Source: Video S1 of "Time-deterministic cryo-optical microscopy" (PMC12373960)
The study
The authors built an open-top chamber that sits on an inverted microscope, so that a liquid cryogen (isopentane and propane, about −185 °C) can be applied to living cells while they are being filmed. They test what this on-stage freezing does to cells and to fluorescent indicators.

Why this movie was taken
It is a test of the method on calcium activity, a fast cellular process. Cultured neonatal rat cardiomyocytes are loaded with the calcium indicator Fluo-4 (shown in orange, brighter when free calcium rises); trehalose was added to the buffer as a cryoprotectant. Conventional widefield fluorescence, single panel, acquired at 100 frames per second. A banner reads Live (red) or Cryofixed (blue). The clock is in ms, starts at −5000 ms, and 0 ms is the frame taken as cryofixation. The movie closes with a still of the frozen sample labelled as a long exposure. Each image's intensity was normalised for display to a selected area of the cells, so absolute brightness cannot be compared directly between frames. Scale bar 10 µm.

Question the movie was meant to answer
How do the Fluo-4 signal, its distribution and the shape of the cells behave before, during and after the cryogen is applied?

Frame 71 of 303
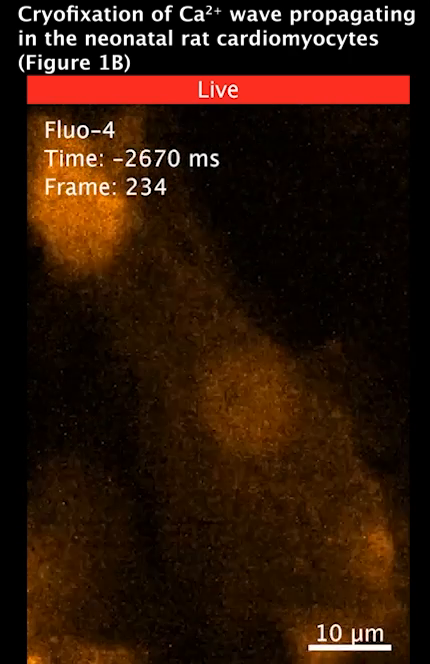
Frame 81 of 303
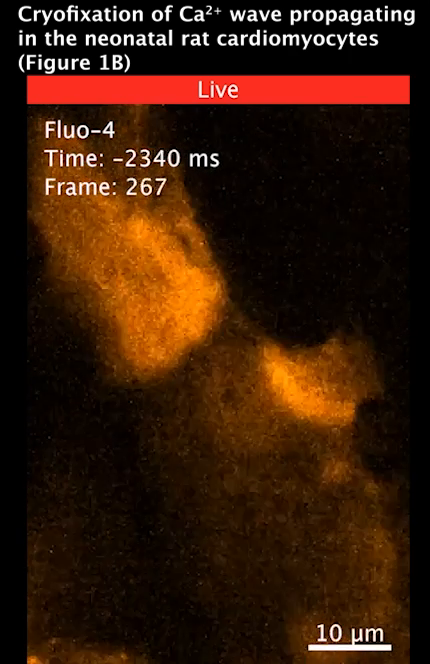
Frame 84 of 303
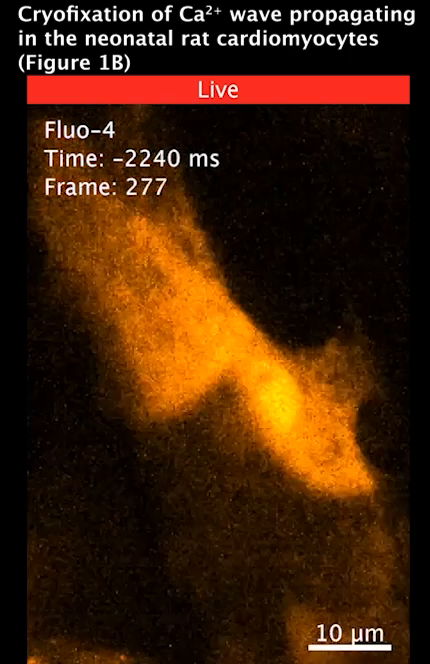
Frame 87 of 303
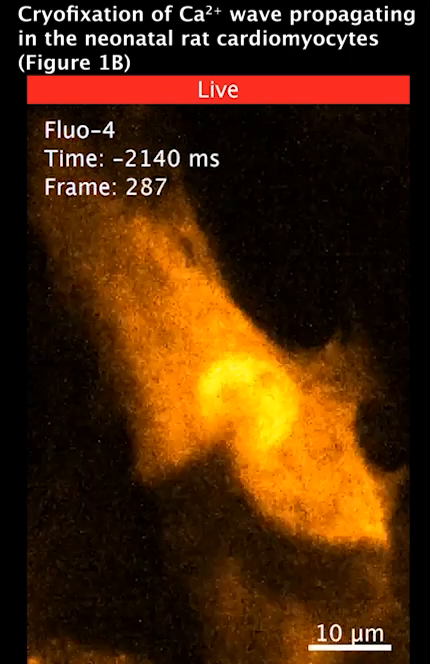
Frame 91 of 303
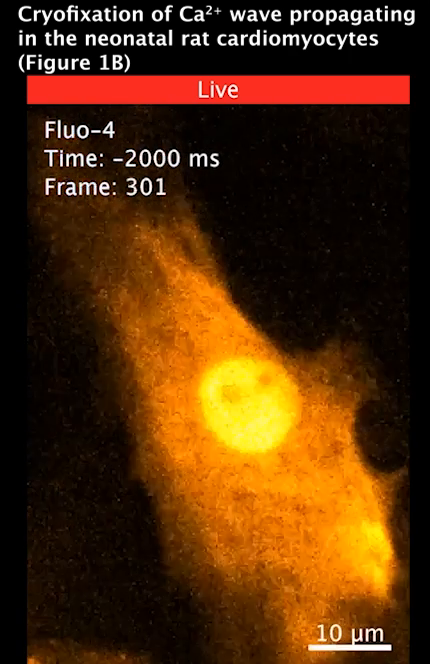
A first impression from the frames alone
The upper end fires in an irregular pattern: a full wave, an abortive one, then a full one after the shortest gap. Seen: this end is active near -5000, about -3600, about -2700 and about -700 ms, so the gaps are roughly 1.4, 0.9 and 2.0 s. The release after 1.4 s moves at normal speed, then stops within about 1 µm, at about the level the first front had reached in frame 1. The next, only about 0.9 s later, crosses that place. Simple time since the last local release therefore does not predict success. Inference: the stalled wave stopped where cytoplasm ahead had not recovered from the first wave, while its own smaller release left the upper stores little depleted. This resembles wave-level alternans. A fixed structural weak point at the stopping place is an alternative.

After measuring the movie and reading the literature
A premature calcium wave dies partway down the cell
In one cultured heart cell, one of four calcium waves started early from a different side, weakened and died about 1.3 seconds after the wave before it, while the three others crossed the same place; incomplete recovery may explain this, but one failure cannot prove it.

The decisive tests, many failures at varied intervals and a store indicator, cannot be run here. What follows rests on one failed wave among four, in one cell.

Heart muscle cells in culture can send self-sustaining calcium waves along their length. In this clip one wave fails. It appears near the upper right at about -3.8 s, moves down, slows from 34 to 14 µm/s and stops; its size falls from about 0.8 of a normal wave to 0.07 over several micrometres. The other three cross the same line. The background is steady, so per-frame display scaling does not explain it.

The first reader's picture of one irregular source needs correcting. The first and the failed wave run downward; the next two come from the left. Full waves are 2.0-2.4 s apart, so the failed one is an early extra event. Beyond the stop line it failed 1.31-1.35 s after the previous wave, while others crossed at 1.98-2.37 s. The 'shortest gap' belongs only to the patch the failed wave had itself activated, where the next wave was full size.

The leading account, at about even odds, is that an early wave met partly recovered cytoplasm and lost strength until it died, while its small release left its own patch readier. Store filling and channel recovery were not measured. One measurement goes against it: resting time since the first wave's decay was 651-813 ms where the failed wave still travelled well and 678-1000 ms where it failed. Local rest alone therefore does not choose the stopping place. In two places the later successful wave also followed a shorter rest than the failed one. A direction-dependent weak point or a widening front remains a serious rival; the first wave, coming the same way, was slowest just past that line. Wave-level alternans is not supported, because two full waves follow in succession.

None of four other movies repeats it. Video S2 has no early event, so it cannot test the idea. In Video S4 an evoked wave fades partway with no visible earlier release in about a second, so a stall need not follow recent activity.

The figures opened use only the last wave (Fig. 1b,c and S8), and keyword searches of text and supplement found no mention of the failed one. Fig. 3a was not viewed. Refractoriness that depends on the previous release, and abortive waves, are already in print. A clean test would give paired local uncaging pulses from one side, varying interval and first-pulse size.

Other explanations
(1) Direction-dependent weak point or source-sink mismatch where a front from the upper right widens (about 27%). For: A and W1 came the same way, W1 was slowest just past the stop line (30 then 46 µm/s), and rest time does not distinguish conducting from failing places. Against: W1 crossed, and W2 and W3 crossed from the left; A was already small upstream.
(2) Weak start or chance failure unrelated to recovery (about 17%). For: the S4 wave that fades partway (evoked, different cell). Against: A advanced about 4.6 µm in the tracked strip before stopping.
(3) Overlapping neighbour cell ending at the stop line (about 5%). For: widefield image, a neighbouring region flashes separately. Against: W1-W3 isochrones cross without a jump; A's edge fades over several µm.
(4) Display scaling, focus or text overlay (about 1%). Against: steady background, and regions changing independently. The overlay covers part of the area above about y=195.

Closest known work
Nearest opened: PMC9855423, paced rabbit atrial myocytes: a large, prolonged release lengthens refractoriness and shrinks the next one. Same dependence on the previous release; differs in pacing and in having no wave that stops in space. What is left as new is one spontaneous example in a neonatal rat cell.
PMC3429053 (opened): atrial model in which a refractory time gates repeated waves. Model only.
PMC4300085 (opened): abortive versus propagating waves set by cluster spacing and pump strength, IP3-receptor model. Same phenomenon, other channel.
PMC6062622 (opened): refractory interval before spontaneous contractions in rat trabeculae; no stalled wave found.
PMC5852542 (opened by keyword): no match.
Abstracts only: PMC3563653, PMC8539281, PMC3656860.

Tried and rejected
Raw red+green intensity compresses bright values, so it was redone on a piecewise scale from the colour table. A first front-tracking script failed and was redone. A at y=320 (3 units) is unusable. W1's onset in A's own zone precedes the clip, so onset-to-onset interval there cannot be measured; only rest from half-decay can. Rejected: single entry point; irregular basic rhythm; wave-level alternans. On recheck, rest time as the full explanation of the stop place was also rejected, and the leading account lowered from 65% to 50%.

